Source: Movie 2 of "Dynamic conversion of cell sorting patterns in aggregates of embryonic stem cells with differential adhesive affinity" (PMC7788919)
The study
The authors mix mouse embryonic stem (ES) cells that differ in how strongly they adhere to one another, let them associate in suspension culture, and follow how the two kinds of cell become arranged. E-cadherin is the main cell-cell adhesion molecule in the early mouse embryo.

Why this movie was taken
It follows a mixture of two undifferentiated ES cell lines from the start of culture. One is wild type (CFG37) and carries a GFP transgene driven by the beta-actin promoter (described in the results as GFP-histone H2B), shown in green. The other (9j) lacks E-cadherin and is unlabelled, so it is seen only in the greyscale transmitted-light image. GFP marks cell type; it does not report adhesion. Cells were dispersed into single cells, mixed 1:1 and placed in non-adhesive dishes. Single panel, green over greyscale; label "WT x Ecad-/-". One frame every 20 min from 0 to 48 h, clock in hours:minutes at top left. Scale bar 100 µm. A separate movie shows labelled and unlabelled wild-type cells mixed as a control.

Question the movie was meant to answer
How do the green and unlabelled cells associate over time, and how are they positioned relative to each other?

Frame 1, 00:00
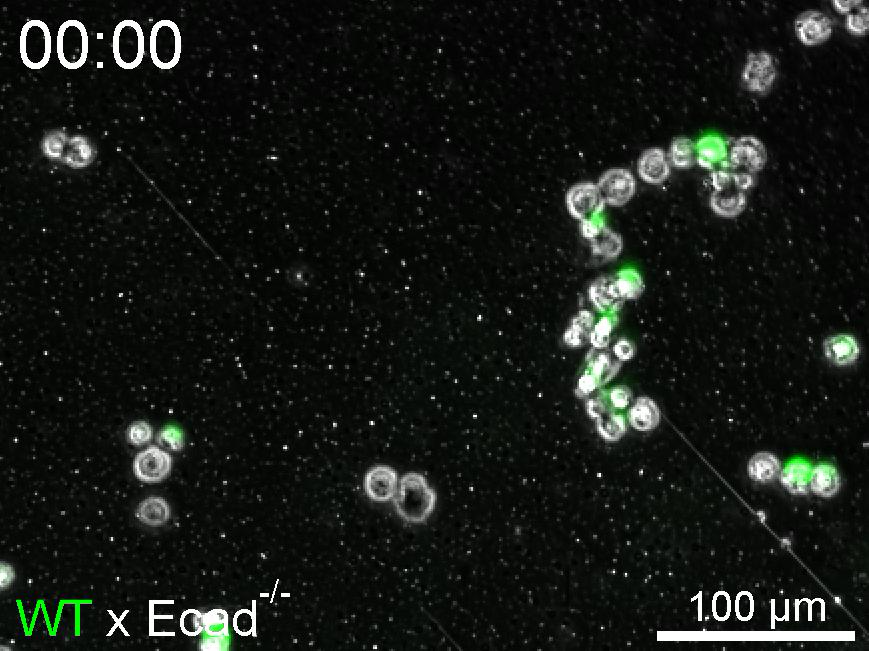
The two ES cell populations here differ mainly in whether they can build E-cadherin junctions. E-cadherin binds E-cadherin on the neighbouring cell, and through catenins couples the contact to cortical actin. In other work, this coupling lowers tension at the contact, so touching cells flatten together and compact. Wild-type cells, marked by GFP, can do this with each other; 9j cells cannot, with each other or with wild type, and must rely on whatever weaker adhesion they retain. Because the dish offers nothing to grip, cell-cell contact is almost the only adhesion available. The mixture therefore tests whether unequal adhesion alone sorts the two types, perhaps with wild-type cells clustering and 9j cells left peripheral or excluded.

At the start, no sorting or compaction is evident. Most cells are round singles, about 10–20 µm across, with cortical tension setting their shape and each outline still distinct. Many touch in pairs, short rows and one long, loose chain, but mostly at narrow points, as expected if they settled or drifted together rather than built junctions. GFP-positive cells lie scattered among unlabelled ones along that chain. Unlabelled cells outnumber them here despite the 1:1 mix, probably through local sampling or dim GFP in some wild-type cells, so an unlabelled cell is only provisionally 9j.

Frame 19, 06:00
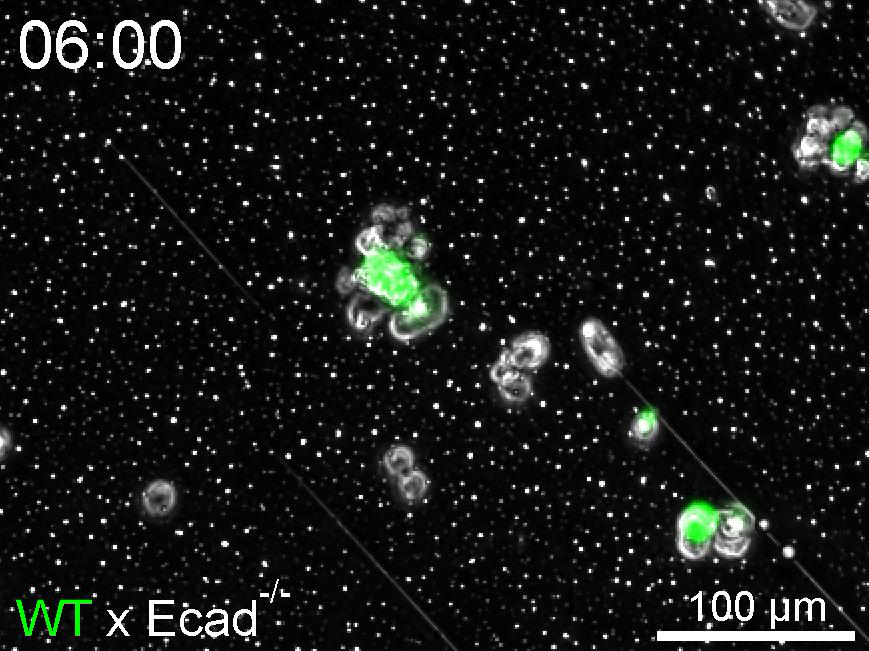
The wild-type cells have sorted into a compact group within the largest aggregate, and this happened in two steps. Cells first gathered indiscriminately: within about 20 minutes the chain folded into a loose clump, which then kept loosening, splitting and regathering, with GFP-positive cells still scattered among unlabelled ones at 03:00. One weakly GFP-positive cell was left behind by 01:40, and a string of unlabelled cells pulled away between 03:20 and 04:40. The GFP-positive cells that stayed joined into fewer patches, and between 05:00 and 05:40 an open, bent aggregate closed up around a single GFP-positive mass, about 40 µm long at 06:00. Cell outlines blur within this mass, while unlabelled cells around it stay rounded and distinct.

Probably, weak contacts let cells collide and exchange neighbours, and E-cadherin then stabilised and widened wild-type contacts, leaving 9j cells outside. Proliferation is unlikely to explain so rapid a merger. The unlabelled cells still hold on, suggesting some E-cadherin-independent adhesion, though their small separate groups remain loose. In the smaller mixed clusters, GFP-positive cells sit to one side rather than in the centre, so full envelopment is not general. Overlap in this projection could also exaggerate the core.

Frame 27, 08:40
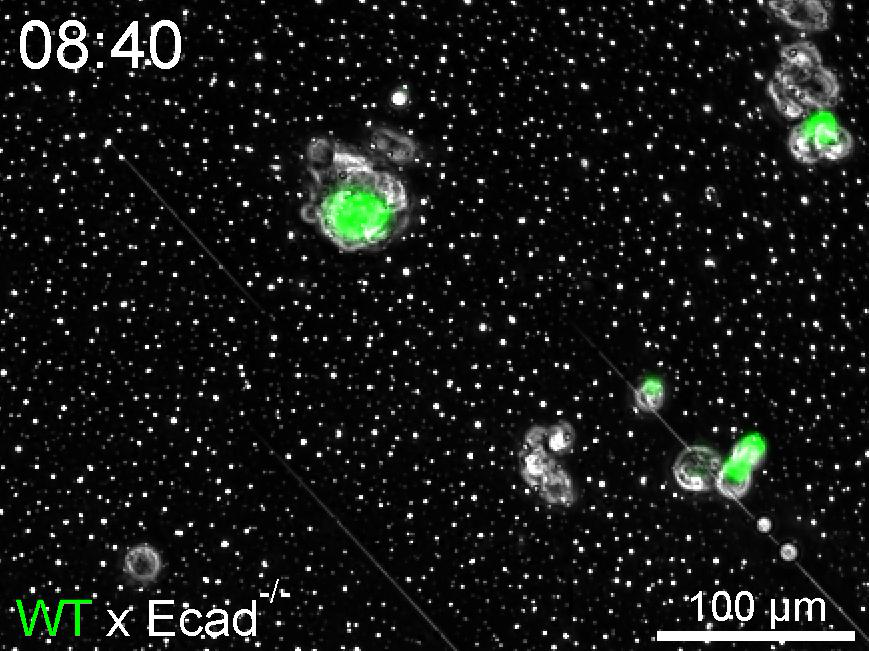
The wild-type cells hold together as one cohesive mass while the unlabelled cells keep changing places around it. In the largest aggregate, the GFP-positive mass stretches to about 43 by 26 µm at 07:20, then shortens to about 36 by 28 µm by 08:40, as expected if E-cadherin contacts and cortical tension pull it toward minimal surface. At 06:20 and again from 07:00 to 07:40 unlabelled cells mostly cap one side, so the enclosure I described at 06:00 was overstated and depended partly on the aggregate's orientation. By 08:40 a thin unlabelled rim surrounds much of the mass, though still thicker on one side, and turning could contribute again.

Contacts among unlabelled cells look reversible: a triplet separates into one cell and a pair by 07:00, then lines up into a loose chain by 08:20 without compacting. This fits weak, E-cadherin-independent adhesion, probably with drift driving the encounters. In the small mixed cluster, GFP-positive cells likewise stay joined while their unlabelled neighbours shift or detach.

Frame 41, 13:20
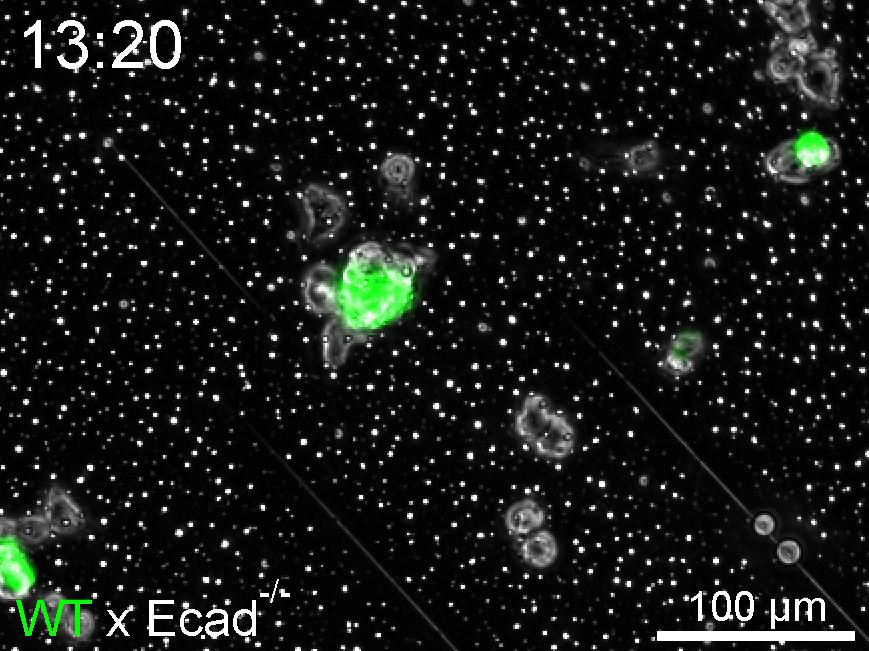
The wild-type cells stay locked together and slowly add mass while their unlabelled coat loosens. The GFP-positive mass remains one compact body but spreads from about 36 by 28 µm to 43 by 35 µm, roughly 45% more projected area, with no visible arrival of GFP-positive cells; division is the likeliest source, although flattening or turning could add to it. The unlabelled cells gather as a lobe on one side at 10:20, spread to opposite sides by 11:00, regroup, and by 12:40 sit around it as separate rounded bumps. By 13:20 two lie clear of the aggregate, probably cells that let go. The rim I described at 08:40 was therefore temporary, not a stable envelope. Without E-cadherin, contacts are probably too weak to resist flow or the cells' own movement, though rotation accounts for some of the rearrangement.

The all-unlabelled group behaves the same way: its four cells line up and split into two pairs, first by 11:40 and again by 13:00, and only one pair shares a broad outline at 13:20. The small mixed cluster is gone from view by 10:20, probably carried off. A second aggregate drifting in at the edge also has a solid GFP-positive mass with loose unlabelled neighbours, so this arrangement is not unique to one cluster. The lone cell with weak GFP, apparently the one left behind at 01:40, remains unjoined.

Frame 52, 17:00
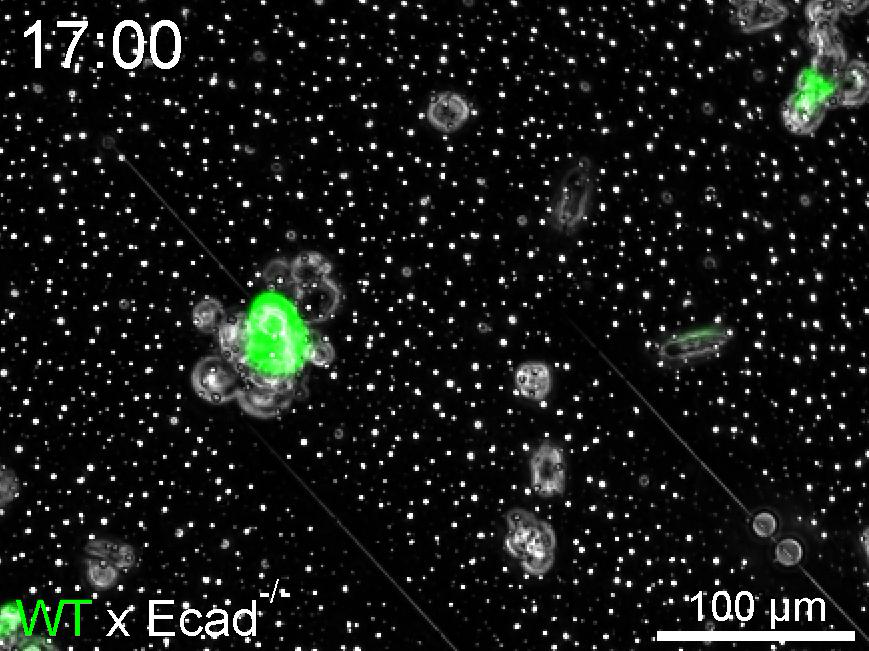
The wild-type cells keep their contacts while the aggregate moves and turns, whereas the unlabelled cells are recaptured and reshuffled. The GFP-positive mass goes from angular at 14:00 to a smoother oval of about 35 by 45 µm at 17:00 without shedding cells, as expected of a cohesive but deformable tissue. Unlabelled cells again bunch on one side, then surround it as rounded bumps. A cell lying clear at 13:20 makes contact again by 15:20, so detachment from the core is reversible.

The aggregate travels about 55 µm while a nearby lone cell moves the other way, making uniform flow a poor explanation and active movement plausible. A weakly GFP-positive cell also stretches to about 35 µm by 15:20 and stays so, suggesting some grip on the dish; my initial premise of almost none was probably too strong.

Among the unlabelled cells, one pair has a brightly rounded member at 14:00 and is a four-lobed group by 14:20 without a visible arrival, probably through division, while the other pair separates by 17:00.

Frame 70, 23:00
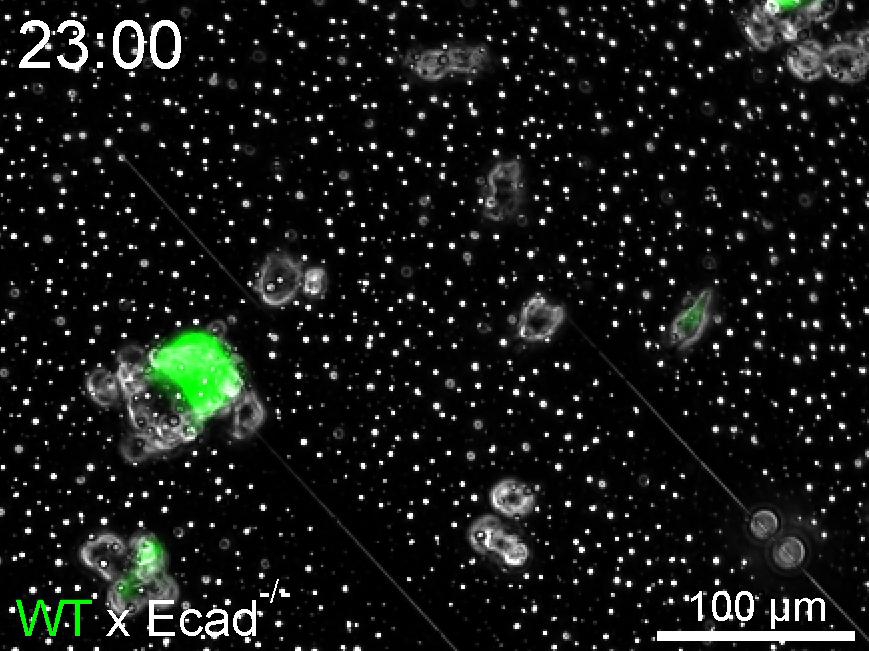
The wild-type cells stay joined as one growing mass, but that mass is not a plain ball: it holds a hollow on the side where the unlabelled cells gather. A trio that touched the aggregate at 17:00 has separated by 18:00 and does not rejoin; the GFP-positive mass loses nothing visible. From about 19:20 to 20:40 the mass is notched, clearest as a crescent at 20:20, with unlabelled cells filling the notch. It looks near-circular, about 44 by 47 µm, at 22:00, and is notched again by 23:00. Its projected area rises by roughly a fifth, probably through division, though viewing angle contributes.

The unlabelled cells follow the same cycle: a lobe while the notch shows, a ring around the core from 21:00 to 22:00, and a lobe again by 22:20. Such quick, joint changes suggest the aggregate turned, with the ring and the round outline seen end-on; my earlier accounts of cells spreading and regrouping probably gave too little weight to rotation. The unlabelled cells may keep wild-type surfaces from closing over them, or the wild-type cells may be starting to spread around them.

Elsewhere, a stretched unlabelled cell rounds by 20:00 and becomes two bodies by 21:00, probably mitosis. The weakly GFP-positive cell shortens, then becomes a spindle again, supporting active shape change.

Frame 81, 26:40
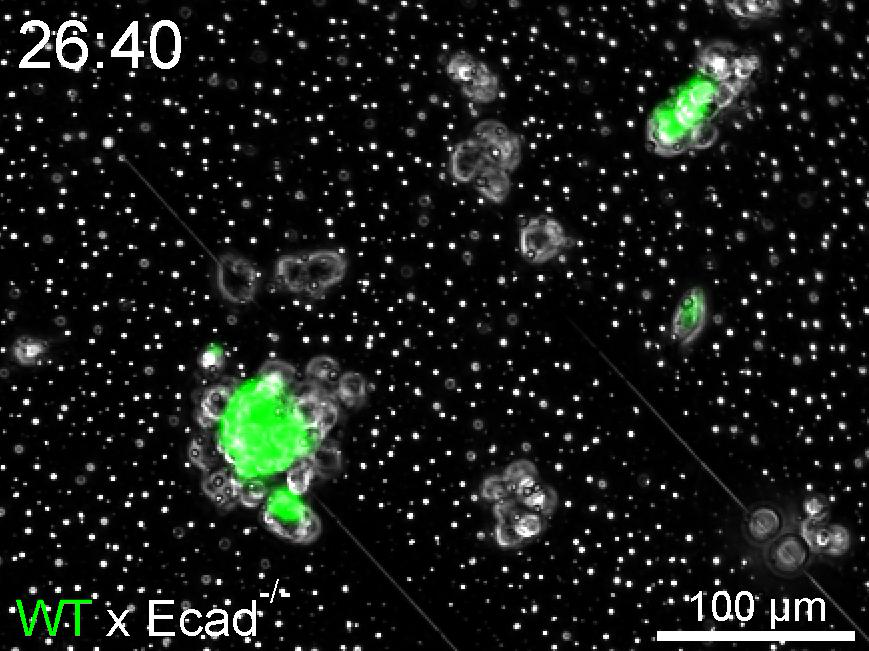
A second, smaller group of wild-type cells has been captured by the large aggregate but has not lastingly joined its core. The small mixed cluster approaches, makes contact by 24:20 through unlabelled cells, then swings around the aggregate. Its GFP-positive cells seem to abut the core at 25:00, but unlabelled cells lie between them again by 26:00, and a narrow gap remains at 26:40; that abutment was either brief or only overlap in projection. Weakly adhesive cells can thus bridge aggregates, yet probably delay sorting by keeping E-cadherin-bearing surfaces apart.

The core had already reached about 45 by 50 µm at 24:40, before any capture, and spans a similar width now, which makes growth by division likely. The hollow facing unlabelled cells shows at 23:40 and again at 25:20–25:40, on the side away from the captured group. A GFP-positive bump protrudes at 26:00, and a small bright body lies free nearby from 26:20; this is possibly a shed or dying cell, so wild-type retention may not be absolute.

Unlabelled groups string together by 25:20, then fold into a lobed clump without smoothing. Another small group gains lobes after one cell rounds brightly at 25:20, probably partly through division. E-cadherin loss therefore permits clustering, but not compaction here.

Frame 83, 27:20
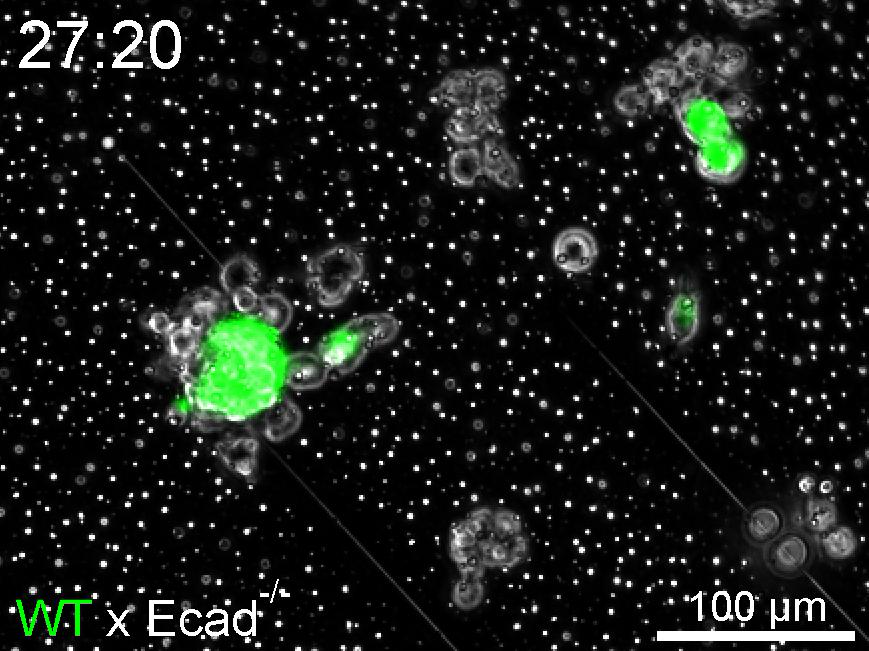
The wild-type core and its attached cells turn together by about a quarter turn, so even the weak contacts of the unlabelled cells carry some mechanical load. The captured GFP-positive group swings through nearly the same angle as the core's unlabelled lobe, which makes crawling over the surface unlikely. It still has not merged. Its narrow separation from the core at 26:40 opens by 27:20 into a chain, with one rounded unlabelled cell linking it to the core, so the bridge is probably stretching and could fail before the two wild-type groups join.

The small bright body I called free also circles with the core and now touches its edge, so it was probably tethered or recaptured.

In the second mixed aggregate, GFP-positive cells hold together as two rounded lobes, perhaps incompletely compacted or seen from a new side, with unlabelled cells now largely toward one end. Two unlabelled groups join by 27:00 but remain an open, uncompacted chain.

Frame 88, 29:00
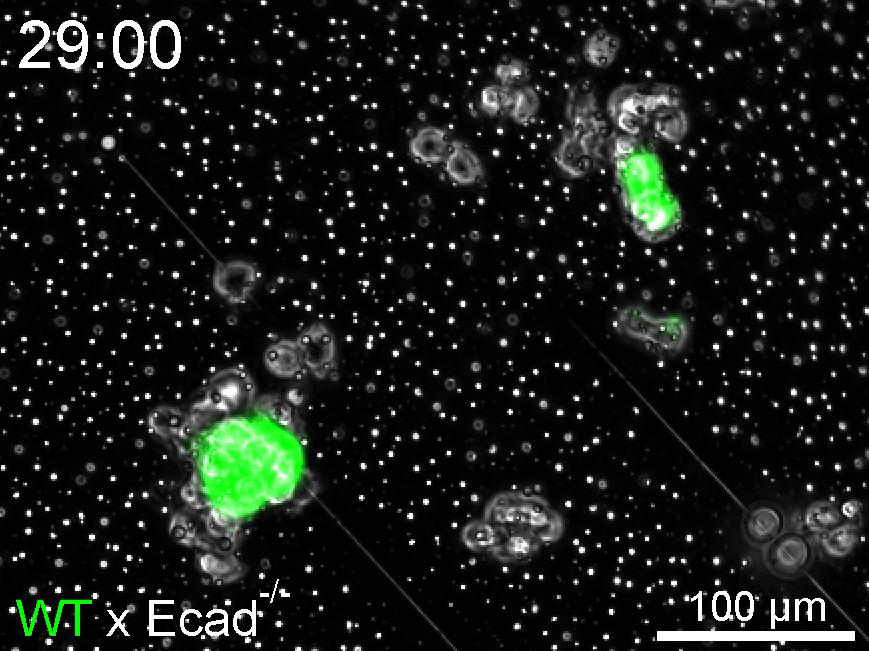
The captured wild-type group joins the main core, probably because E-cadherin-bearing surfaces finally made a lasting contact. I expected the unlabelled bridge might break, but by 27:40 the smaller group is a rounded body lying against the core, and by 28:00 it is most likely the arm drawn out of one continuous GFP-positive body. Joining was thus quick once the groups lay side by side, after a slow approach of more than three hours.

The core also shows its unlabelled-filled hollow again at 27:40, on the side opposite the joining group, so the hollow is not the seam between them. It makes the mass bean-shaped at 28:20. By 29:00 the outline is nearly circular, about 50 by 56 µm, but the aggregate moves about 50 µm between 28:00 and 28:20 and nearly 40 µm in the next 20 minutes, so turning could hide the hollow. I cannot credit the smooth outline to contact widening and cortical tension alone.

Unlabelled cells remain in loose patches outside the core. Elsewhere, an unlabelled chain breaks into a trio and a pair by 28:20, further evidence of weak contacts. In the second aggregate, the GFP-positive mass looks round at 27:40, then elongated again at 29:00, suggesting a tumbling elongated body rather than lasting compaction.

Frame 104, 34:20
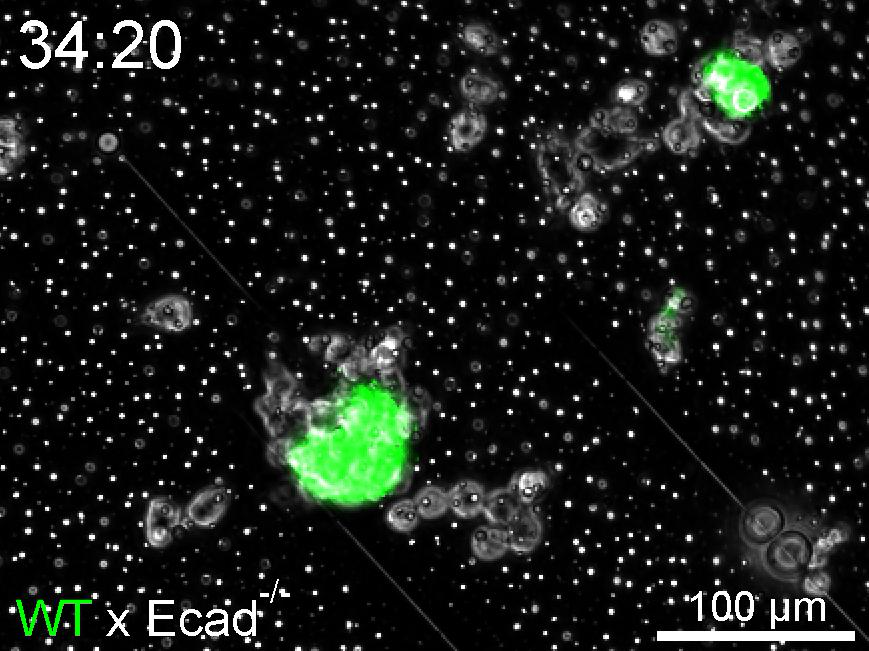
The wild-type mass holds together but stays cup-shaped, with unlabelled cells lodged in its hollow. A notch appears by 30:20–30:40, deepens by 31:40 and persists to 34:20, turning with the aggregate. The near-circle at 29:00 was therefore probably a viewing angle. Because the core already showed such a hollow before it captured the second wild-type group, incomplete fusion is not needed to explain it. The trapped cells may block wild-type surfaces from meeting across the gap, or wild-type cells may be spreading around them; uneven division could also shape it. The mass is now about 68 µm in its longest dimension and its projected area is about a quarter larger than at 29:00, so growth by proliferation is increasingly likely.

Unlabelled cells gather as a ragged patch beside the core by 31:40, partly by capturing a nearby pair, while others separate. The lobed unlabelled clump opens into a beaded chain, so its earlier folding was reversible, and one end of that chain reaches the core's flank by 33:00.

The second wild-type group, apparently the one returning after leaving view, shows two lobes at 33:20 but one compact oval of about 35 µm at 34:20. Its lobes may have merged, or lie end-on.

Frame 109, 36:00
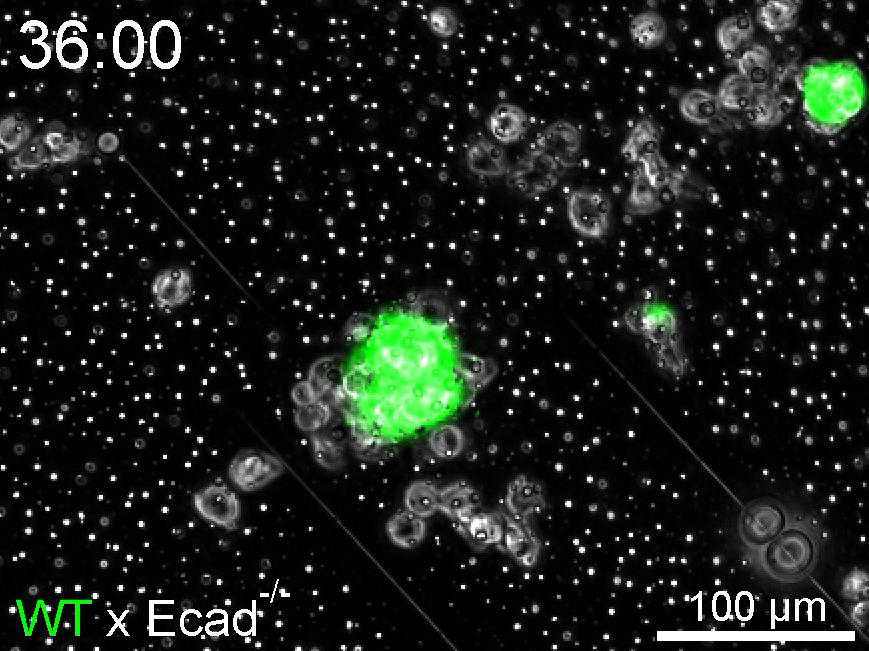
The main wild-type mass again looks compact, with its hollow either closing or turning out of view. The cup is still clear at 35:00, with unlabelled cells packed in its mouth. It then shallows as the aggregate turns and travels about 40 µm, and by 36:00 the mass is a broad, bumpy body of about 60 by 66 µm. E-cadherin contacts zipping the two arms together could do this, but unlabelled outlines now overlap one edge, so the hollow may simply face toward or away from us. The hollow has gone out of view and returned several times already, so I would not yet call this closure.

The unlabelled cells remain outside, mostly as a knobbly patch on one flank with a few singles elsewhere. The second wild-type group shows two lobes again at 35:00, so its oval at 34:20 was probably an end-on view. Its unlabelled chain stretches and breaks into loose patches, while the wild-type cells stay joined. In the small weakly labelled group, GFP gathers into one rounded body by 36:00, probably a cell rounding up, though division and death both remain possible.

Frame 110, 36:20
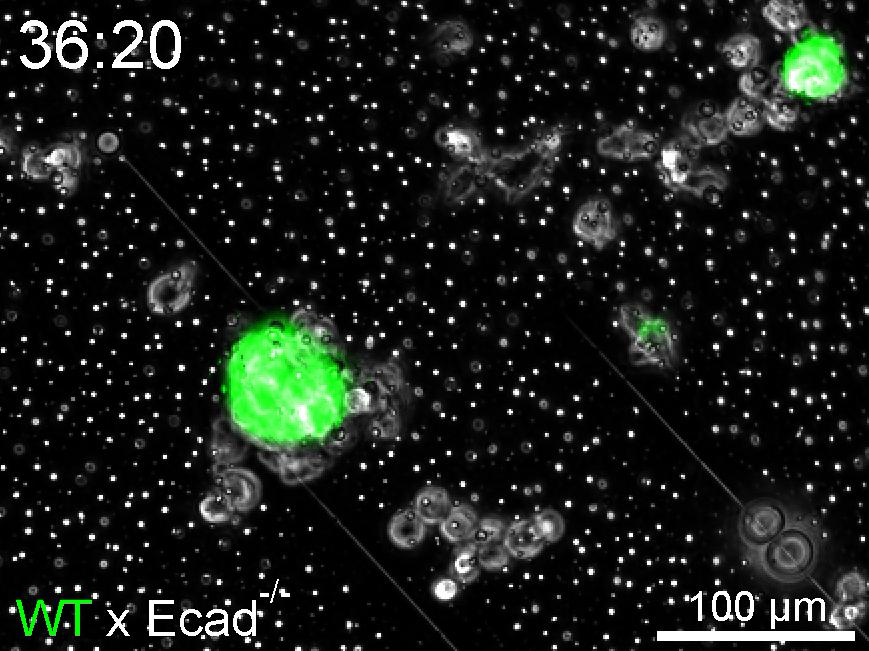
The wild-type mass stays intact through its largest single move yet, about 60 µm in 20 minutes, and now shows a smoother outline of roughly 60 by 66 µm. No notch appears in this new orientation, and the unlabelled outlines overlapping its edge at 36:00 are no longer evident. That is compatible with E-cadherin contacts having closed the hollow, but the hollow has vanished and returned with earlier turns, so it could equally face toward or away from us.

The unlabelled cells now lie mostly on the trailing side and below, leaving the leading edge bare. The aggregate probably rolled, or dragged its weakly attached cells behind it; it also reached a nearby unlabelled pair, which now lies against its fringe. A lone cell and the unlabelled chain nearby barely moved, again arguing against uniform flow, although a taller aggregate could catch more current.

That chain opens into distinct round cells without compacting. In the weakly labelled group, GFP is dimmer and irregular again, so its rounding was brief, with no division resolved.

